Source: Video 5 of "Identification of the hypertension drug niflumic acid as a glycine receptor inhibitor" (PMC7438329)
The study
The authors bathe zebrafish embryos in approved drugs and other bioactive compounds, touch them and watch how they move, looking for compounds that act on glycine receptors. They also record glycine-evoked currents from receptors expressed in Xenopus oocytes.

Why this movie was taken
It is one of a set of touch tests at 48 h post-fertilization, with a 1% DMSO control and four drugs. Here a wild-type embryo was exposed to 500 µM niflumic acid, an anti-inflammatory cyclooxygenase-2 inhibitor, for 30 min beforehand. The tail is touched with forceps (dark tool, lower right). Single greyscale view under a dissection microscope, with no fluorescent marker. The methods give 200 frames per second, but a figure legend mentions 100 Hz frames, so the frame interval is uncertain. No clock or scale bar.

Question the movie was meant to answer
How does an embryo treated with this drug respond to touch?

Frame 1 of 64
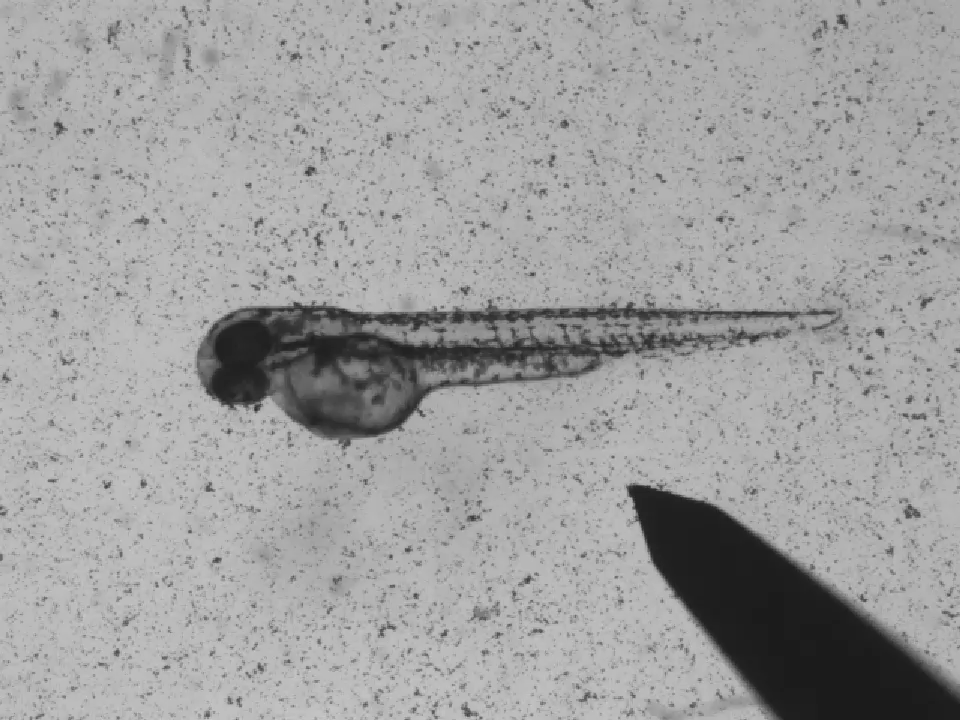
At rest, this 48 h embryo holds the circuit the touch will test. In zebrafish of this age, Rohon-Beard sensory neurons innervate the trunk and tail skin. They excite commissural spinal interneurons (PMC4179717) and, through ascending pathways, hindbrain reticulospinal cells such as the Mauthner neurons. Motor neurons then contract the trunk muscle on one side, while commissural interneurons release glycine onto the opposite side. Glycine receptors there pass chloride and hold those motor neurons quiet, so a normal embryo bends fast to one side, then alternates bends that carry it away.

The drug is most likely 200 µM nifedipine, not niflumic acid: the untreated control is the second file of the set, which makes this file Video 4. The densely speckled bath, unlike the clear baths of the other embryos, could be undissolved drug. Nifedipine blocks L-type calcium channels, and dihydropyridines have been reported to inhibit glycine receptors in other preparations. If crossed inhibition failed, both sides would contract together and the trunk would shorten, or arch dorsally or ventrally, instead of bending to one side. A sensory, excitatory or muscle block would more likely leave a weak response or none. Zebrafish muscle uses its L-type channel as a voltage sensor that passes no calcium (PMC8184209), so blocking calcium entry alone need not paralyse it.

The forceps have not reached the tail, and the trunk lies straight and extended, with no sign of a bend or sustained contraction. The two eyes are offset, so the embryo is rolled somewhat from a pure side view. This frame gives the resting body length against which shortening can be judged.

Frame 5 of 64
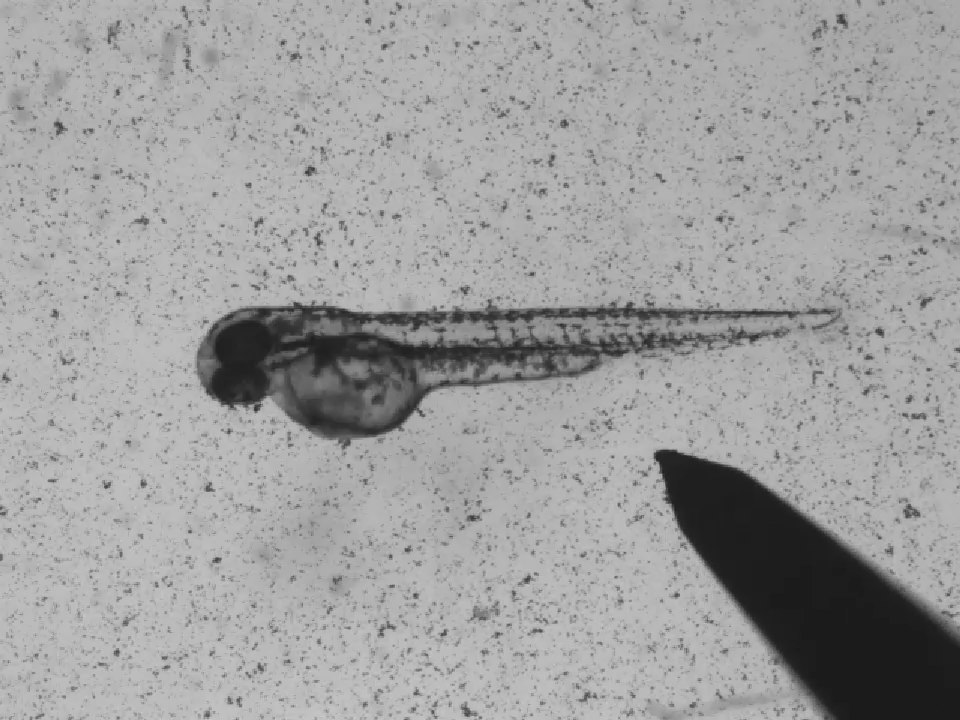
The embryo stays at rest while the forceps close part of the distance to the tail without touching it. Head, yolk and tail tip keep their positions, and the trunk keeps its length, so the axial muscle neither bends nor shortens on its own. That argues against ongoing drug-induced convulsion or tremor at this moment, although the window covers only about 20 to 40 ms at the stated frame rates and would miss occasional spontaneous contractions.

The stillness says little about glycinergic inhibition. With the motor circuit quiet, a loss of crossed inhibition could remain hidden until sensory input drives motor neurons. The approaching tool probably pushes some water ahead of it, but that evokes no visible movement. Rohon-Beard endings in the skin have presumably not yet been strongly deformed, so this is not a failed touch response. Any later movement can be timed from contact.

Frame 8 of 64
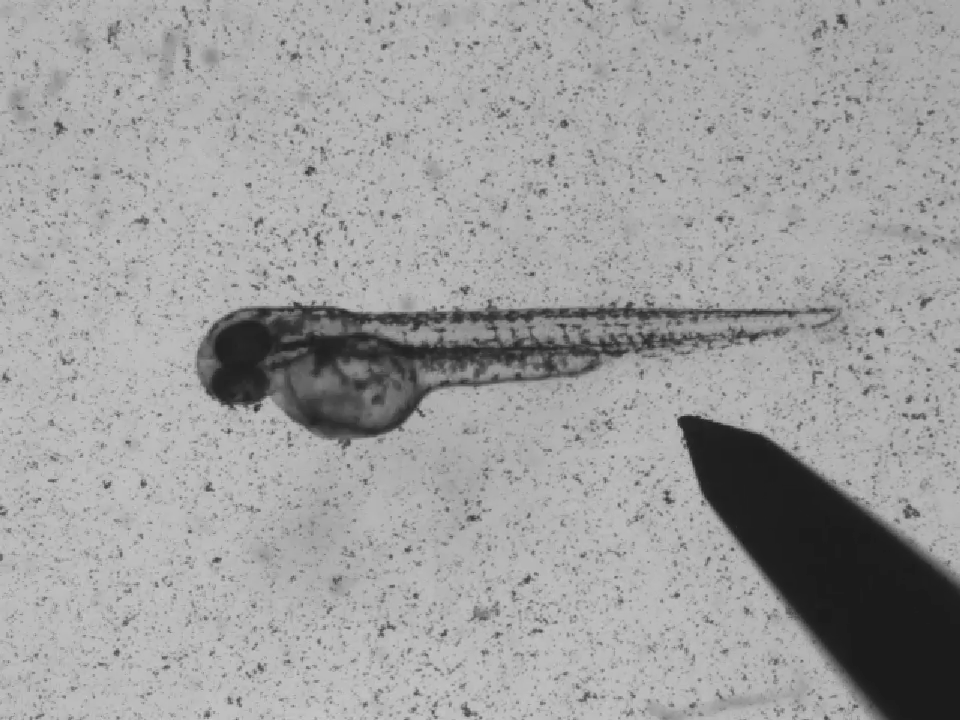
The embryo still shows no motor response: head, yolk and trunk hold their places, and the trunk keeps its resting length, while the forceps close about a third of the remaining gap to the ventral side of the tail, behind the yolk extension. Only the tail tip has lifted dorsally, by about 0.3% of body length, grading to nothing by mid-trunk. Water pushed ahead of the tool probably does this, because the bend is tiny, local and directed away from the tool. The pigmented tail is not yet touched, so the Rohon-Beard endings have probably not received enough deformation to fire the circuit.

The moving water could in principle stimulate the young lateral line, whose first trunk neuromasts are being laid down at about this age in other zebrafish work. If any such signal arises here, it does not recruit the trunk muscle. This adds only about 15 to 30 ms of quiet baseline and does not separate intact from blocked glycinergic inhibition, or from a sensory or muscle block.

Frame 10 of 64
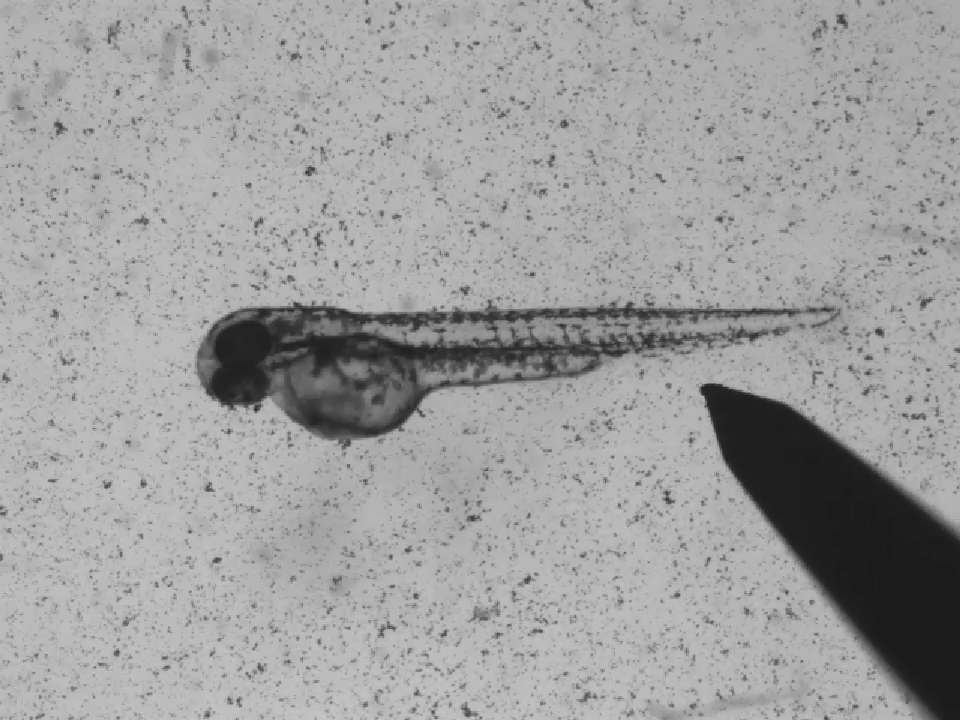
The embryo still makes no movement of its own: the head, yolk and trunk hold position and the trunk keeps its resting length, while the forceps close a little under half of the remaining gap to the tail, now a bit further behind the yolk extension. The tail tip continues its slight passive lift away from the tool, now about 0.4% of body length. The motor circuit therefore stays below threshold for recruiting trunk muscle for another two frame intervals, about 10 to 20 ms. This still does not test glycinergic inhibition.

What will matter next is where the skin begins. In zebrafish of this age, a thin, nearly transparent median fin fold extends beyond the pigmented muscle and carries sensory endings. Its ventral edge is hard to make out here, so the tool, or the water it pushes, may deform the fold and excite Rohon-Beard endings slightly before the tool appears to reach the tail. Any latency measured from visible contact with the pigmented tail could therefore be underestimated by a few frames.

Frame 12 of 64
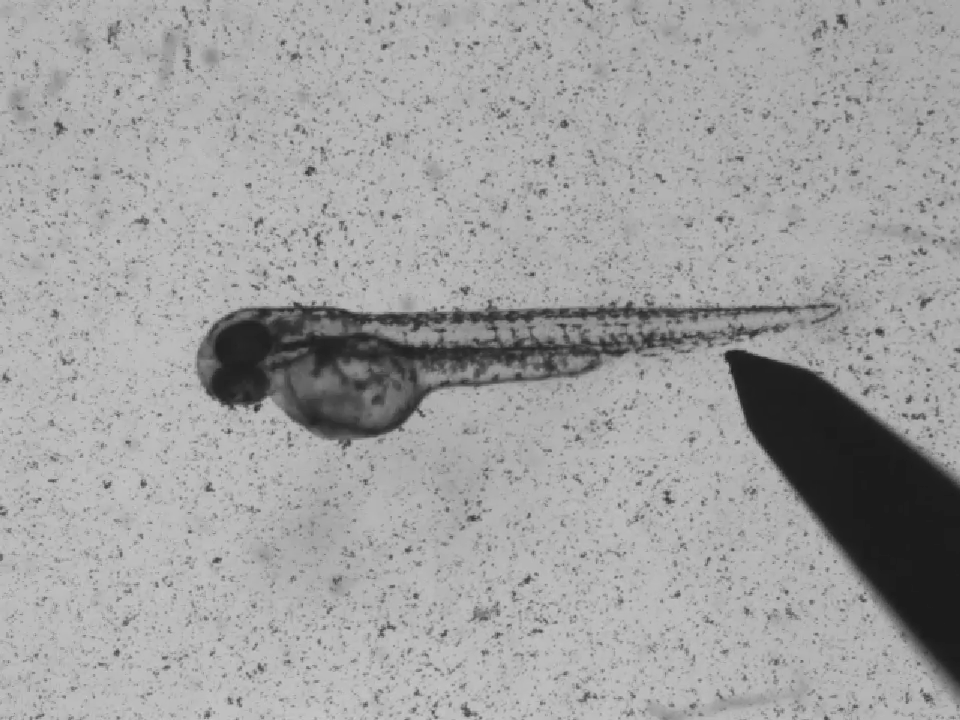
The embryo's tail is receiving its first clear mechanical stimulus, but no motor output has followed. The tail tip has been pushed dorsally by about 1% of body length since the start, more than half of it in the last two frames, while a narrow gap still separates the forceps from the pigmented ventral edge. The tool is therefore probably pressing on the transparent fin fold and its Rohon-Beard endings, or driving a cushion of water against it; the single view does not separate these.

The displacement is largest at the tip, smaller nearer the tool and absent from mid-trunk to head, and the body keeps its length. This fits passive bending rather than muscle contraction, which would bend or shorten trunk far from the tool. The lack of a motor response is not yet a failure: sensory conduction, spinal and hindbrain relay, and muscle activation typically take several milliseconds or more, comparable to one or a few frames here. Frame 12 is thus a reasonable earliest bound for contact.

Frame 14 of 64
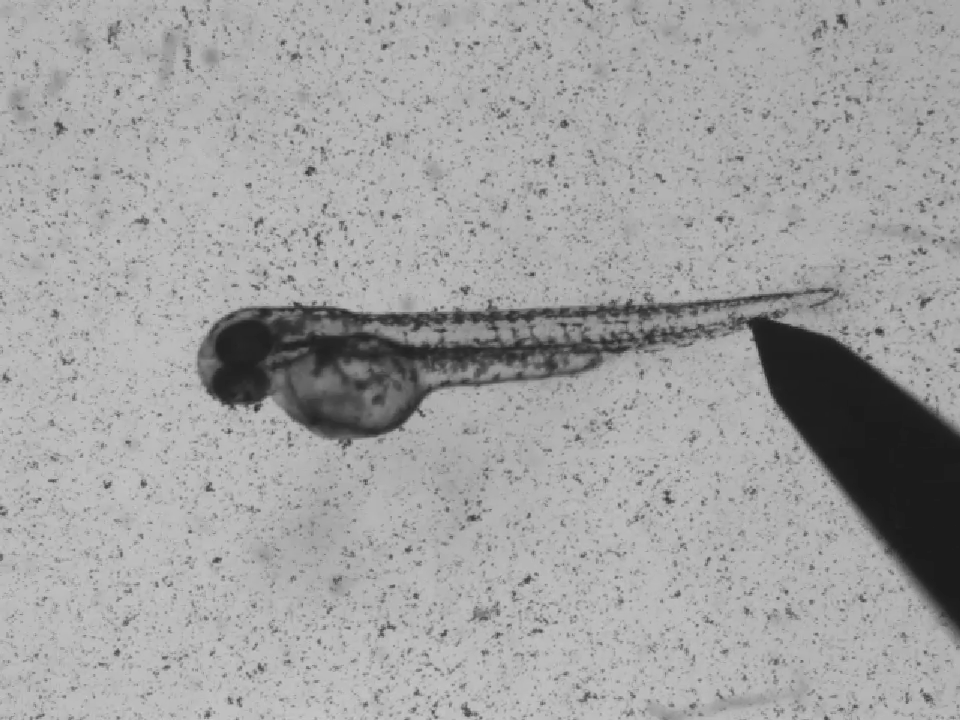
The touch is now a clear stimulus: the forceps press directly on the ventral tail and bend it further dorsally. The tool reaches the pigmented edge at about frame 13, and the push that began just before grows through frame 14. Rohon-Beard endings in the compressed skin are probably firing. The deflection grows with the tool's advance and is largest toward the tail tip, while the head and yolk stay nearly fixed and body length is essentially unchanged. This fits passive bending of the tail, with the stiff notochord spreading the load smoothly forward, rather than muscle contraction.

Direction will help separate push from response. The trunk is seen roughly from the side, so contraction of one flank would swing the tail mostly toward or away from the viewer, not dorsally, and would also turn the head and change how the two eyes overlap. With only one or two frames since evident contact, the lack of a motor response is not yet abnormal.

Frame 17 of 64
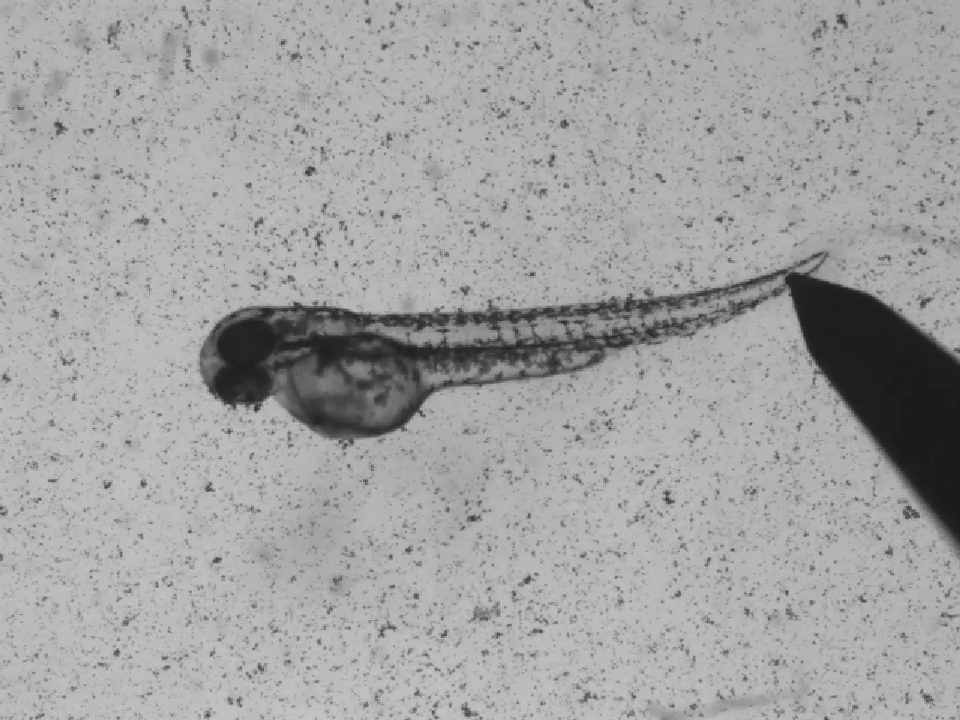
The forceps are still bending the tail passively, and no clear muscle response has emerged. The tail rises dorsally in step with the tool in each frame, curving smoothly from behind the yolk extension. The tail tip draws slightly toward the head, about as expected when a tail of fixed length is bent, so this is not evidence of bilateral contraction. The tool also slides along the ventral skin toward the tip, so it probably recruits the receptive fields of further Rohon-Beard neurons.

Head and yolk both slide tailward by the same small amount, about half a percent of body length, without any tilt of the head. A body moved as one piece is more likely dragged by friction from the sliding tool than contracting, though the very start of a contraction could be hidden in it. About four frames have passed since evident contact, 20 to 40 ms at the possible frame rates. In this study's untreated embryo the first bend appears three to four frames after contact, so the delay is slightly long but does not yet show a failed response or locate any block.

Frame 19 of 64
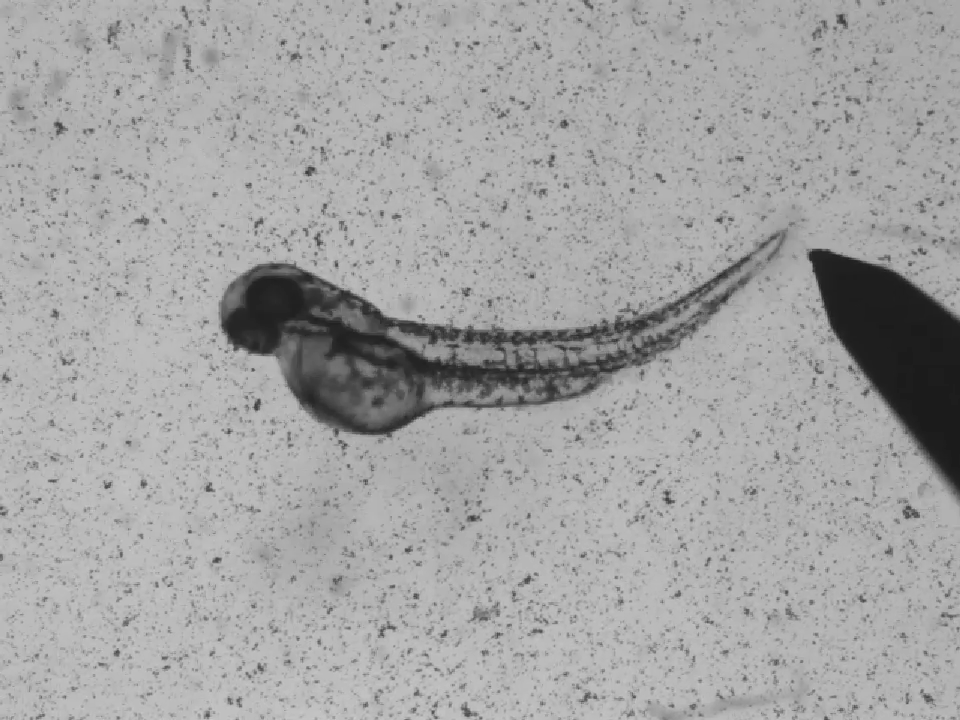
The embryo now contracts its own muscle and arches its back: head and tail lift dorsally while the mid-trunk and yolk drop ventrally. The head tips back by about 12 degrees at frame 18 and 27 degrees by frame 19. The tail pulls clear of the forceps and keeps curving, so pushing cannot explain this. Sensory input, central excitation, neuromuscular transmission and muscle therefore still work, at least in part. Onset about five frames after evident contact is roughly 25 to 50 ms.

The direction is abnormal. The head rotates within the plane of view while the two eyes keep their offset, so it neither yaws nor rolls much, as it would if one flank bent the body. In this study's untreated embryo, by contrast, the first bends turn the head enough to change which parts of the eyes are seen. A dorsal arch requires left and right muscle to act together, probably more strongly in the dorsal half of the myotomes, or against a ventral side stiffened by the yolk. That fits weakened crossed inhibition, although a drug effect on muscle on both sides could look the same. The snout-to-tail distance falls by about a tenth, mostly through curvature.

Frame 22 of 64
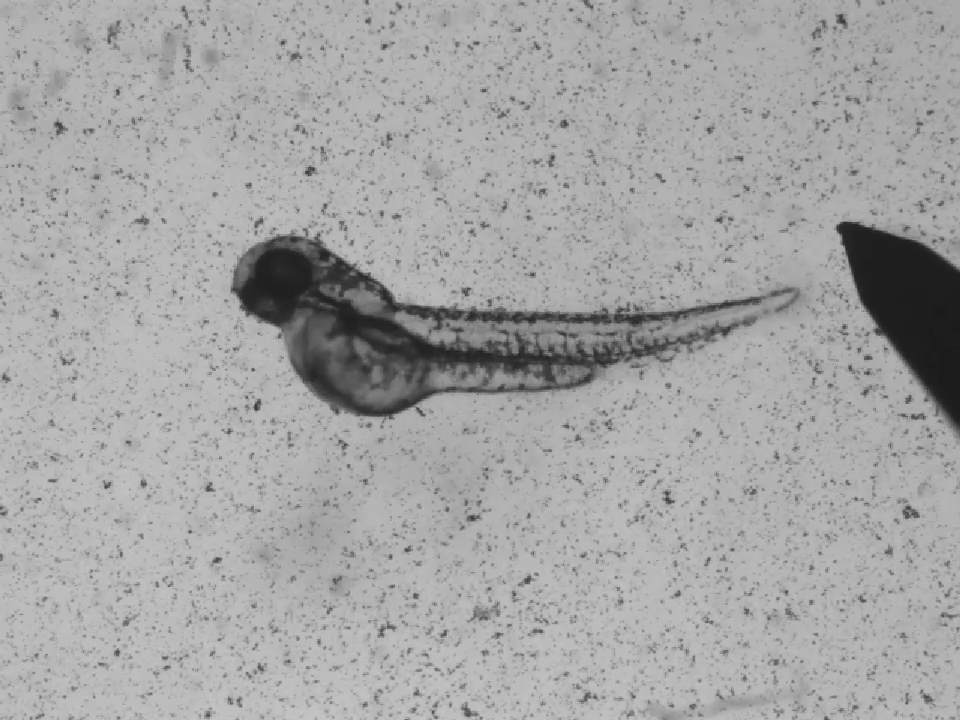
The embryo's dorsal arch peaks at frame 20 and then gives way at the tail only. The head tips back to about 33 degrees and stays there, while the tail swings toward straight without crossing into an opposite bend. Snout-to-tail distance is shortest at frame 20, about 15% below rest, and is still some 12% short at frame 22.

Curvature no longer explains all of this: the tail behind the yolk extension, now only gently curved, measures about a tenth shorter than at rest. Muscle on both sides is therefore probably still contracting together and compressing the body axis, with the dorsal head retraction held by the same bilateral drive. This is what weakened glycinergic inhibition of the opposite motor neurons would give. Slow release of calcium-activated tension within muscle is an alternative. The tool is clear of the tail, so elastic recoil of the notochord may help it straighten.

From frame 21 the two eyes overlap more, showing that the embryo is rolling toward a truer side view. Roll about the long axis does not by itself shorten the body, but some out-of-plane bending could. Alternation has not appeared.

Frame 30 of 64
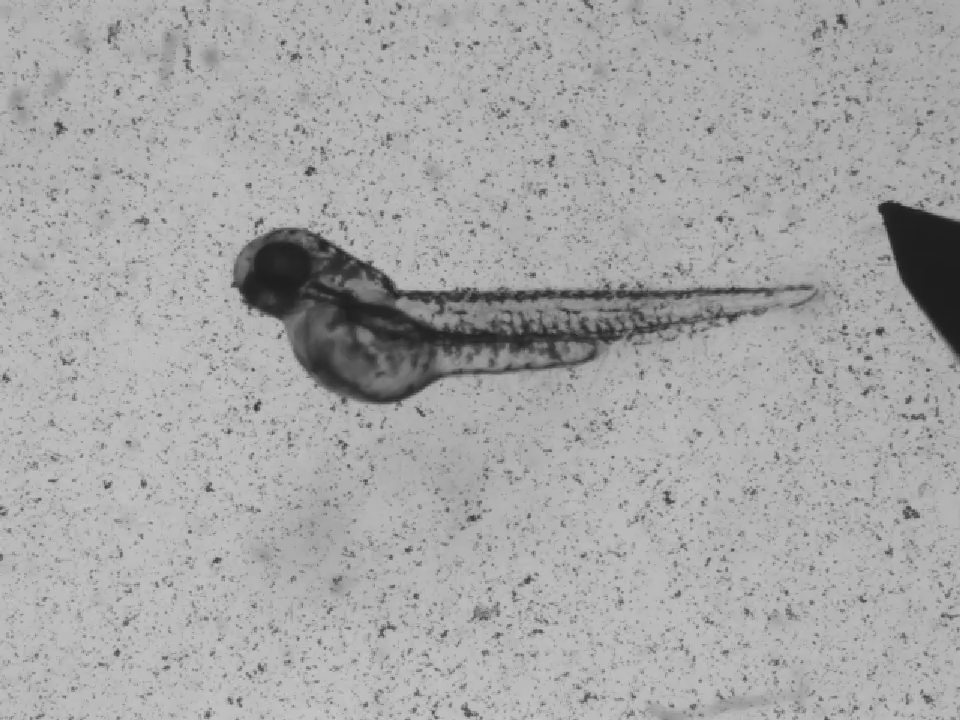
The embryo is holding a shortened posture with its head drawn back, instead of swimming. Its tail straightens quickly until about frame 25, then slows and almost stops without crossing into a counterbend. Meanwhile the middle of the trunk shifts dorsally and flattens, and the head stays tipped back by about 30 degrees. Snout-to-tail distance regains only a few percent and remains about a tenth below rest.

With the tail now nearly straight for several frames and the tool clear, its curvature accounts for little of the shortening. Left and right axial muscles are probably both still active, so their sideways forces cancel while the body stays compressed and the head retracted. Zebrafish bandoneon mutants, which lack normal glycine receptor clustering, also contract both sides when touched and shorten (PMC4925712), and this study's strychnine-treated embryo holds a similar shortened body with the head drawn back. The likeness supports weak crossed inhibition here, but does not show that nifedipine, the probable drug, acts on the glycine receptor.

Simple relaxation after a twitch could also straighten the tail, but would not readily explain the retracted head. Across these eight intervals, 40 to 80 ms, no alternating bend or propulsion appears.

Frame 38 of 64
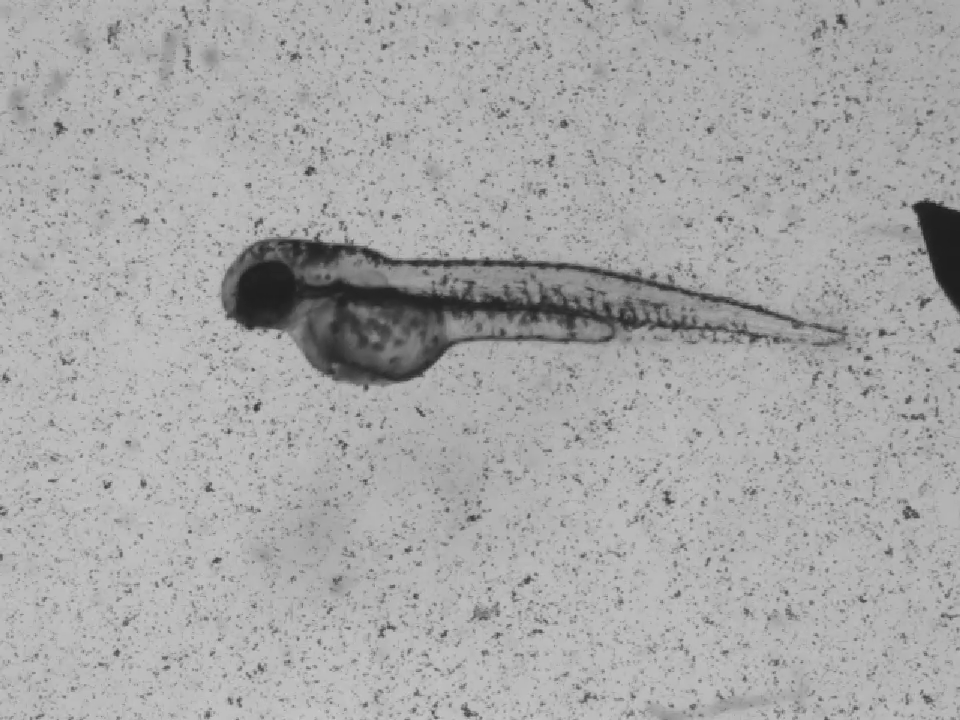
The embryo is now coming out of its shortened posture, probably because muscle on both sides is relaxing. It holds still until about frame 31, then lengthens by roughly 7% before levelling off near frame 37. In the same frames the head comes down by about 20 degrees. Most of the lengthening lies ahead of the end of the yolk extension, where the retracted head unfolds from the trunk; the tail behind it gains only a few percent. Release of bilateral contraction, strongest in the dorsal trunk and neck region, with recoil of the stiff notochord, fits well.

The two eyes come into line as this happens, so the embryo also rolls to a nearly exact side view as it relaxes, which may mean that the same muscle tension had been holding it tilted.

The tail also curves ventrally as the mid-trunk rises, opposite to the dorsal arch. Elastic overshoot, water drawn by the retreating forceps or weak ventral muscle activity could each cause this. Repeated alternation and forward swimming are still absent.

